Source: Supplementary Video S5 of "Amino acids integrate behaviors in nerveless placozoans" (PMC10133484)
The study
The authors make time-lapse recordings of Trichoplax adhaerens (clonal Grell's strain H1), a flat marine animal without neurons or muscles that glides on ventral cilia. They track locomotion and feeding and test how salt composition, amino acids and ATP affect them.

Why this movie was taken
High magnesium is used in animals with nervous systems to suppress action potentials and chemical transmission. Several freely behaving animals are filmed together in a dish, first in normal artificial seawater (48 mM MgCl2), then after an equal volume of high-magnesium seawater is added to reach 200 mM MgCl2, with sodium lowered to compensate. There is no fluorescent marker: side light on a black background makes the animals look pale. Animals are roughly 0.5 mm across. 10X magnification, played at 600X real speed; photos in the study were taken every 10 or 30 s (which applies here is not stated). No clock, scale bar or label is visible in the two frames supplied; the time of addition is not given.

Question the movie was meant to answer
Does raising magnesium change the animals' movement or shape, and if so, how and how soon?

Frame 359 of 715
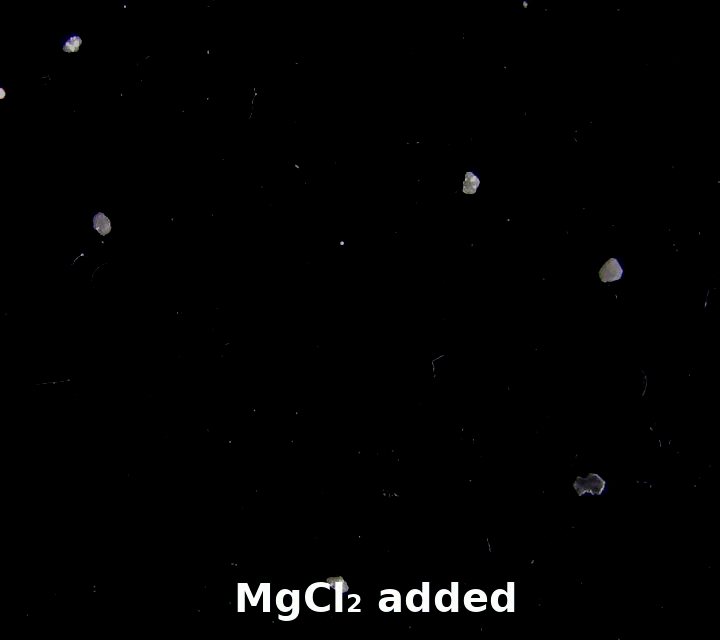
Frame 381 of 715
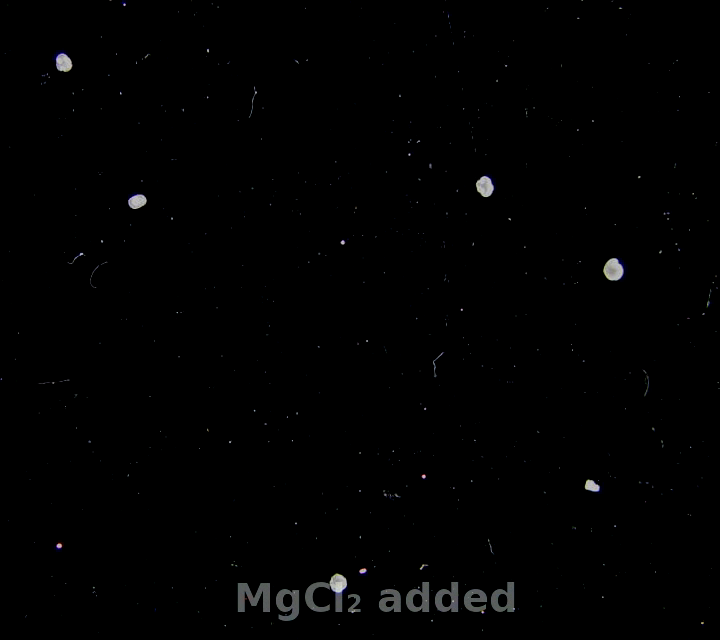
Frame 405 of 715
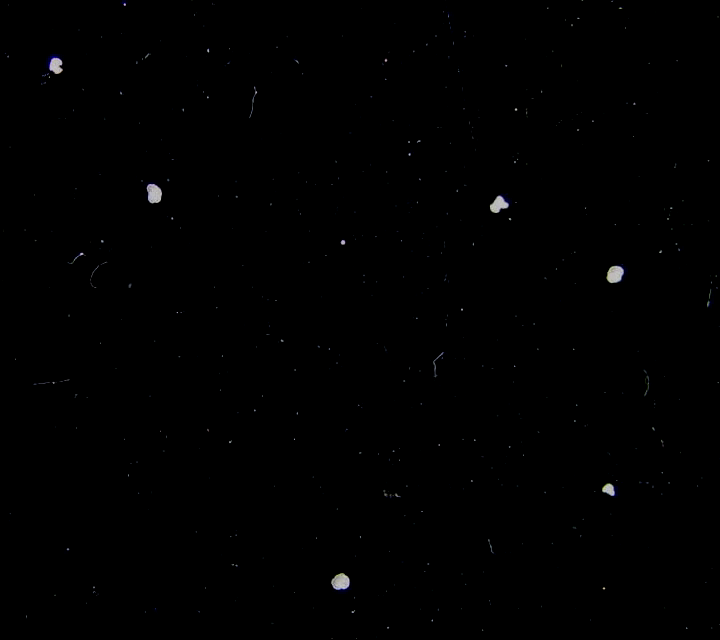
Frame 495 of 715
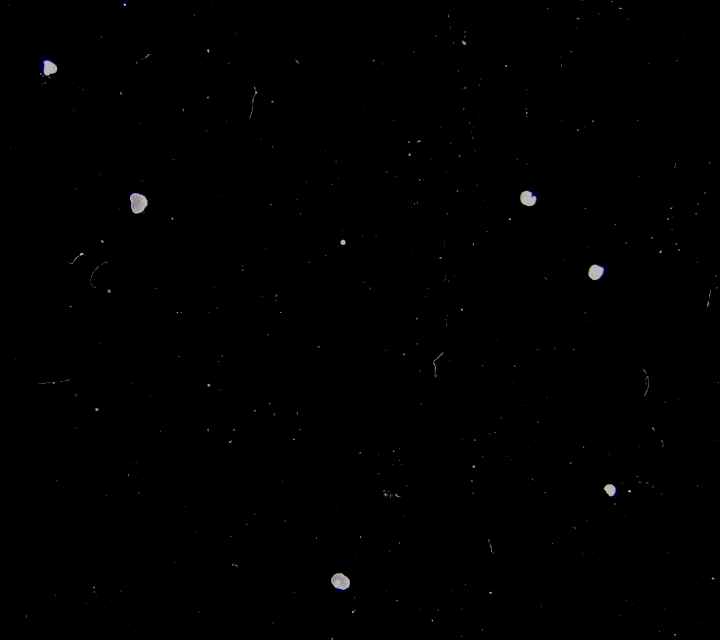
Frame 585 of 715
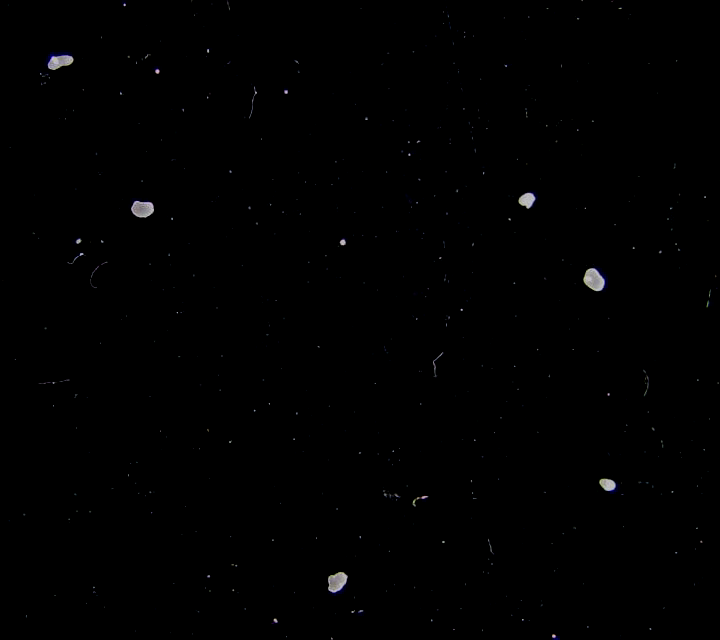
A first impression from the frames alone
The contraction is transient but the loss of travel is not. Seen: after the dish jump four plates shrink, most strongly around 400-500. They then spread until five of the six animals are at or above ordinary area by the end, while travel stays low. Inference: two processes with different time courses follow the same solution change. Shape may adapt, through osmotic or ionic adjustment or restored tension balance, while propulsion stays blocked for as long as the solution is present. Known: magnesium can block calcium entry and calcium-triggered secretion, so lasting loss of mucus or peptide release is possible but untested here.

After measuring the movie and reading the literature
Shrunken animals re-spread but do not travel again
After high-magnesium seawater was added, four of six nerveless animals shrank and three of those spread out again, but of the two re-spread animals that had been travelling before, one stayed on the spot and the other regained only part of its travel.

Trichoplax glides as a flat ciliated sheet, so outline and travel need not change for the same reason. I tracked all six animals through the solution change.

What cannot be tested comes first. There is one dish, with no plain-seawater pour, low-sodium control or washout, and neither attachment, mucus nor osmolarity is visible. Cause is therefore open.

Four of six animals contract clearly, to 0.40-0.62 of their control area; left and bottom reach only about 0.82. Three of the four recover, and lower-right reaches only 0.70. Thresholds, debris brightness and scale rule out a simple imaging artefact. However, centre and upper-left had control dips almost as deep, so only right and lower-right go far outside control.

Travel is lost in five of six: late positional spread is below every equally long control window. The sixth, right, was already stationary. Thus the full claimed pattern, contraction and recovery without return of travel, is met by two of six, centre and upper-left, and upper-left partly resumes travel. Onset does not separate the processes, because arrest and minimum area fall at similar times.

Propulsion is not simply blocked. Step length falls in several animals and then returns partly or fully, with shape wobble contributing. What stays missing is net displacement, as the source concludes.

The published behaviour closest to the shapes is detachment, folding, reattachment and unfolding, with calcium-dependent mucus needed for gliding. Notched or C-shaped outlines are visible in three animals, but a solidity test supports folding in only one of six, and the compact phase looks longer than the published minutes (timing inferred). I still rank weakened grip with slow re-flattening first, at 0.4; ionic or osmotic shrinkage and active contraction are close behind.

In low calcium, four of four tracked objects enlarge during arrest, but initial shrinkage is unproven and some overshoot. Glycine addition shows no pooled area fall.

The source reports the arrest and continued shape change; Figure 3 has no area trace, and Figure 1D plots area only for feeding. Nine searches found no magnesium area curve. What is left as new is small: a described area time course, complete in two of six animals, without a tested mechanism. Area, attachment and speed after matched pours and washout would decide it.

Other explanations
1. Transient osmotic or ionic shrinkage with later adjustment: about 0.25. For: slow smooth recovery; compact outlines without notches in several animals. Against: solution described as osmolarity-corrected; left and bottom barely shrink. Projected area is not volume.
2. Active contraction of epithelium or fibre cells, then relaxation: about 0.2. For: compact shapes; an upper contractile layer is described. Against: no direct measurement.
3. Pouring disturbance unrelated to magnesium: about 0.1 for the area change. For: whole-dish jump; no equal-volume plain-seawater control. Against: no pooled fall after glycine, though its added volume is unknown; minimum comes 50-90 frames later.
4. Lighting, scale, threshold or ordinary shape change: about 0.05. Ordinary shape change remains possible for part of the dip in centre and upper-left but not right or lower-right.
Reader's 'propulsion stays blocked': not supported as worded; steps partly or fully return, net displacement does not.

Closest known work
Nearest: PMC6737977 (opened): detachment, folding, rotation, reattachment and unfolding; low calcium reduces mucus, adhesion and migration. Left as new: an area time course in high magnesium in which area returns while travel does not, complete in two of six animals.
PMC10133484 (opened, source): same arrest with continued wobbling; no magnesium area trace. Its Figure 1D already shows area and speed changing within feeding cycles.
PMC5612019 (opened, passages): calcium-free animals keep beating cilia and changing shape, do not glide or rotate, adhere weakly; normal gliding resumed after about half the solution, which also contained peptide, was exchanged for normal seawater.
PMC4558020 and PMC10507113 (opened, passages): no magnesium behaviour experiment found.
PMC10089153 (search abstract only): coordination falls with size.
Nine searches found no report of area loss and recovery in high magnesium.

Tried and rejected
Lighting and threshold artefact (debris reference, four thresholds). Scale change (0.7%). Folding by solidity: raised in one of six only, against my first reading. Rotation by image registration: absolute rotation not consistently raised after the addition; the bottom animal's summed -973 degrees in frames 395-450 is a weak measure on a changing outline and is not used as evidence. Area-path correlation after the addition: 0.06 to 0.73, too variable for a common cause. Order of events: sustained arrest starts at frames 417-497, close to the area minima at 409-449, so onset does not separate the two processes; only recovery does. Short-window displacement: control already has quiet spells (lower-right 45%, left 25%, right 89% of windows under 6 px), so 164-frame spread was used. Integrated brightness as volume: unusable.

